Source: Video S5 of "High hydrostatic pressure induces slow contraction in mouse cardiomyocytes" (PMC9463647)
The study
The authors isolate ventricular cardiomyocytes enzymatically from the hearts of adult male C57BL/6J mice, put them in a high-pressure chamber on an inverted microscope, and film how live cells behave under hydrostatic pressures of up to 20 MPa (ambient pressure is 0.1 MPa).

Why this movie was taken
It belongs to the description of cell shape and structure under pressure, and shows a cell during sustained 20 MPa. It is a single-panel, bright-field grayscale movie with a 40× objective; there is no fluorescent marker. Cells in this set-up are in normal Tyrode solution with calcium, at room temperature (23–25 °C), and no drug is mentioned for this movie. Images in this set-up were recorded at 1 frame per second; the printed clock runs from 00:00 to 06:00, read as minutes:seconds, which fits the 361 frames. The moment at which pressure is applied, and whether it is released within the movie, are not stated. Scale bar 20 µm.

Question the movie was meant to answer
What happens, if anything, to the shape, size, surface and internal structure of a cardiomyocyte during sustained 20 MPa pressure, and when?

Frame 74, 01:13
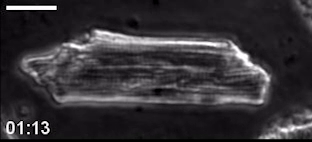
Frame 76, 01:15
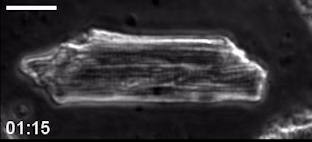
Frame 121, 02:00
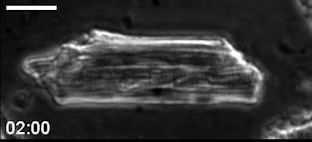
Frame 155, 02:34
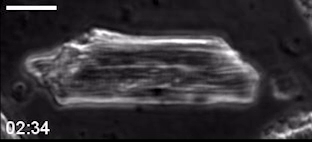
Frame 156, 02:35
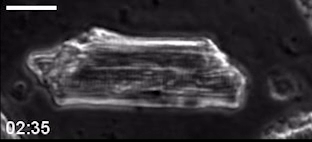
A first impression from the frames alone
Resting length ratchets down: much of the baseline loss falls in or around beats. Seen: the 01:14 beat leaves about 1 µm unrecovered. The 02:34–02:35 contraction resets the baseline from about 95 to about 86 µm, and it never returns. Between bouts the length is nearly flat (about 02:00–02:28 and 03:26–03:42), and from 04:13 each beat recovers less. Inference: the cell may have several quasi-stable lengths, with a transient activation moving it to the next. Short sarcomeres might stay held by slowly detaching cross-bridges under pressure, by lost restoring force (titin, microtubules), by slip on the glass, or by a stepwise rise in diastolic calcium. This history dependence goes beyond simple slow contracture.

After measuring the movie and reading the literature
Heart cell under pressure shortens partly in jumps
In one filmed mouse heart cell at 20 MPa, resting length fell both by a slow creep and by sudden drops that came with spontaneous contractions, most of the sudden loss in a single burst; the cause was not tested.

Not tested first: this film has no calcium dye, no pacing and no ambient-pressure cell that beats. It cannot say why resting length drops with beats, or whether pressure is needed.

What is seen comes from one cell. I measured the striation period in every frame, which reports the contractile units rather than the outline. After the initial compression, sarcomeres creep from 1.70 to 1.56 µm at roughly 0.9 nm/s for 140 s, interrupted at 01:14 by one beat that leaves about 17 nm unrecovered. At 02:34 they shorten by about 0.1 µm in one frame, in the left, middle and right of the cell. A bout of contractions follows and the cell settles at 1.449 µm by 03:05. Of seven beats or beat groups before 04:12, five leave a clearly lower level, one is marginal, and one leaves none. Between later beats the length is nearly flat. Of 286 nm lost, 55-60% falls in beats, most of it in the single bout, and about 42% is smooth creep. The claim that 02:00-02:28 is flat is wrong. A neighbour stays still and no frames repeat, and slip on glass cannot change striation spacing in all three regions.

Other movies help little. In two pressure movies without beats, cells shorten smoothly toward a plateau, so beats are not needed for shortening. In S7, one of three cells carries a calcium wave, shortens abruptly, and its measured end does not return for 15 s although its calcium signal falls below the pre-wave level. Against this, a neighbour the paper calls resting also retracts a long way, smoothly; the dye is single-wavelength and bleaching, the cell rotates, and its pressure is ambiguous in the paper.

The most likely account is ordinary: spontaneous calcium release in a stressed, probably damaged cell adds to pressure contraction, raises resting tone and ends in hypercontracture. The paper treats this cell as a collapse case, perhaps from enzyme damage, and shows stills only. Spontaneous contractions with raised diastolic calcium are reported after electroporation. A self-holding shortened filament state is not excluded but is untested. Two measurements go against a strict ratchet: the 01:14 deficit is caught up in one of two extrapolations, and the beats at frames 183 and 245-248 left no residue. The near-stop of creep around 1.44 µm may simply be a mechanical balance. What is new is the beat-by-beat description in one cell. Pacing cells at 0.1 and 20 MPa with a ratiometric dye would test the cause.

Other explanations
- Several quasi-stable lengths with beats as switches (about 15%). For: near-flat levels at 1.449, 1.433 and 1.428 µm. Against: continuous creep for the first 140 s; later levels only 5-16 nm apart; 2 beats or groups without a step; one cell.
- Beats only bring forward one continuous approach to a final SL (about 15%). For: one extrapolation catches up after 01:14, and creep nearly stops once SL is about 1.44. Against: the other extrapolation does not catch up; the 114 nm bout equals about 130 s of prior creep.
- Slowly detaching cross-bridges as such (about 5%). Against: slow release predicts relengthening, but the 11-s and 17-s flat stretches show none. Continuously cycling bridges are not excluded.
- Complete loss of restoring force (about 3%). Against: single beats relengthen within 1-3 s, and SL rose 1.404 -> 1.489 over frames 163-169.
- Slip on glass, focus, stage or splice artefact (under 2%). Against: striation period changes in all three windows, the neighbour is still, no frames repeat.

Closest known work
- PMC9463647 (source; opened): nearest. Same cell, slow contraction and collapse already shown. Left as new: the frame-by-frame SL trace, with 5 of 7 beat groups leaving a lower level and creep nearly stopping after the bout, in one cell.
- PMC9665944 (opened by keyword passages): electroporated rat myocytes show spontaneous contractions with spontaneous calcium release and raised diastolic calcium, read as a possible membrane defect. Same kind of activity; different stimulus, and no per-beat residue in the passages read.
- PMC10003533 (not opened; abstract opening): pressure potentiates submaximal force in skeletal muscle.
- PMC9013801, PMC10911597 (not opened): sarcomere variability and cross-bridge detachment; no ratchet in the abstract openings.
Hypercontracture after spontaneous release in overloaded myocytes is established knowledge; searches in checks returned no paper quantifying it this way.

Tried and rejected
- Whole-mask length and threshold edges were spoiled by debris; replaced by striation FFT.
- SL is unreliable from about frame 255 and lost after about 270.
- Image-difference spikes in S1 and S4 looked like possible beats; SL does not step there and frames show only small shifts or a tugging neighbour.
- S1 SL drifts slightly upward (4.535 -> 4.56 px, about 0.6%), opposite to shortening.
- S7 line scan gives a 60-px retraction but the cell rotates off the line; by eye the tip moves about 31 px (about 12 µm). Only the lack of return is relied on. The other end was not measured.
- S7 counter-evidence: neighbour b1, which the paper describes as at rest without a wave, loses 48 px at its tip smoothly over the movie and b2 about 12 px, so lasting tip movement does not need a wave; only its abruptness in cell a is distinctive. Cell a's tip had moved outward before the wave (240 -> 252 px).

